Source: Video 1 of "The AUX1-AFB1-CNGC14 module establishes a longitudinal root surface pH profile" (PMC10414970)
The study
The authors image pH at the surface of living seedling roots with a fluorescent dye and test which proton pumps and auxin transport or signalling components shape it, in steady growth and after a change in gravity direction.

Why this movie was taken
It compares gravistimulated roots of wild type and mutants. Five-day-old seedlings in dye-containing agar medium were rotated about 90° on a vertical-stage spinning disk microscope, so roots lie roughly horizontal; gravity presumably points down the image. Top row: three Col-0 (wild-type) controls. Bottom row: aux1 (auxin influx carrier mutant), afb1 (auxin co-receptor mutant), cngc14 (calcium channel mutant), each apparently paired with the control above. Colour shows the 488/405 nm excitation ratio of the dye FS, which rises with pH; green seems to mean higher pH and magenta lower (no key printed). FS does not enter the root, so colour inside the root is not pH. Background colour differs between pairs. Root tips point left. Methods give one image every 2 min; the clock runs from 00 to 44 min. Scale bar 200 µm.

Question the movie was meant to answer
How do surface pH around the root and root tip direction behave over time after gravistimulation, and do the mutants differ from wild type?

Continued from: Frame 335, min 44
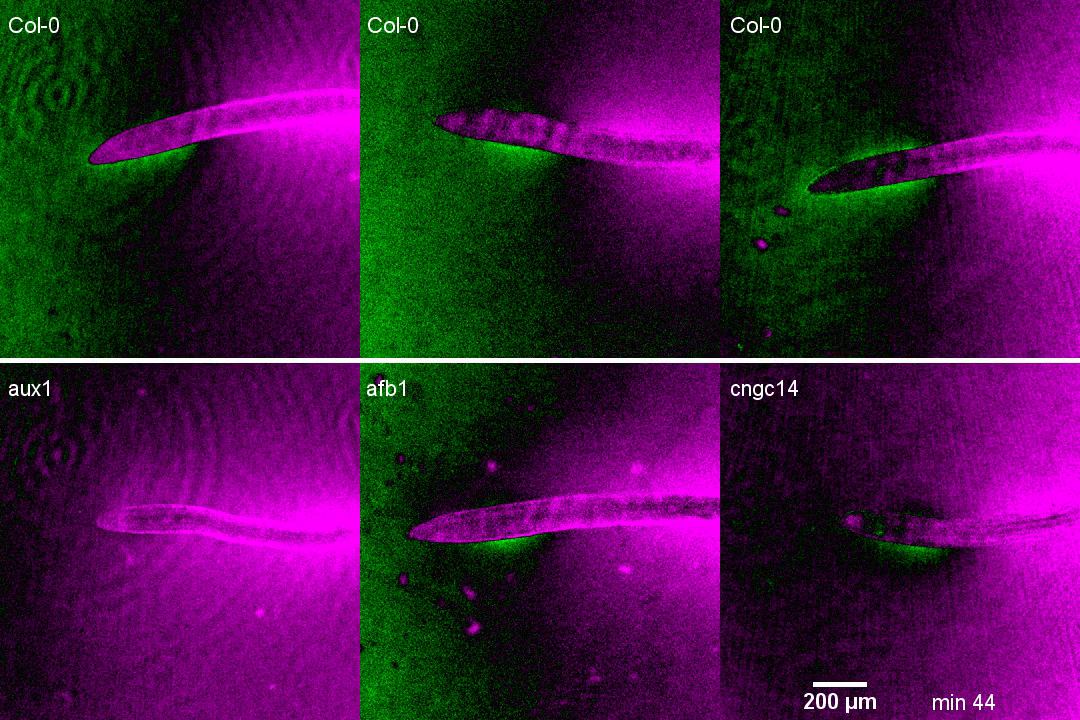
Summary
A gravistimulated root redirects auxin from its cap to the lower flank. From other work, AUX1-driven uptake and rapid AFB1–CNGC14 signalling then favour net proton influx, which slows elongation, while H+-ATPases acidify the surface [PMC10264606]. Here, wild-type roots began with an alkaline zone behind the tip, two-sided in the left and right controls, and acid medium around older parts. By min 02 all three were more alkaline below, and this lasted to min 44 despite field-wide fluctuations, weakening late in the right control. The cngc14 root was clearly asymmetric by about min 10. The afb1 root showed a modest lower bias from about min 14, fluctuating around min 22–26 and stronger late. The aux1 root showed none.

Bending followed slowly. Wild-type tips had turned 1–3° by min 16, 2–4° by min 22 and about 8–11° by min 44, including the middle root, whose tip moved level from an upward-tilted axis. The afb1 root turned 8–10°, cngc14 only 2–3°, and aux1 not at all. All roots elongated, and acid medium spread tipward.

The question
The movie answers partly. The wild-type answer is clear: surface pH becomes asymmetric within minutes (min 00 versus 02; still present at 22–44), before visible bending, and the tips then turn gradually (compare min 00, 22 and 44). The mutants differ in surface pH: aux1 has no detectable asymmetry, while afb1 and cngc14 develop it later, with shorter or weaker lower bands (min 06, 16, 34, 44). Measured against their own starting angles, aux1 does not bend, cngc14 bends little and afb1 bends as much as wild type. One root per mutant, unequal starting angles and differing backgrounds prevent firm comparison, and some delay may separate rotation from clock zero.

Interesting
1. Surface pH and bending came apart in two mutants: cngc14 built a flank difference like its control's yet turned only 2–3°, while afb1, with a weak early difference, turned like wild type. The afb1 root also advanced about 240 µm against 180–200 µm in its control, and cngc14 about 100 µm against 140–160 µm. Other work found a reduced early gravitropic response in afb1 in only one of two experiments [PMC7048394]. Confidence is moderate for the angles, low for the meaning with single roots; measure flank pH and curvature together in many seedlings, including the double mutant.

2. The right control kept an alkaline upper rim while the middle root's upper flank became acid, yet both bent by similar amounts. The difference between flanks may matter more than absolute pH. Confidence is moderate for the pattern, low for the meaning; correlate calibrated flank pH with each flank's growth rate.

3. In the left control, and slightly in the right, the shootward end of the alkaline zone moved tipward farther than the tip advanced, so the zone shortened. The paper's recording of a wild-type root growing straight down shows the same shortening, with pulses in strength, so it is probably not caused by gravistimulation. Cells may switch to net proton export as they mature, or acid may simply diffuse through the agar. Confidence is moderate for the shortening; track epidermal cells and vary medium buffering.

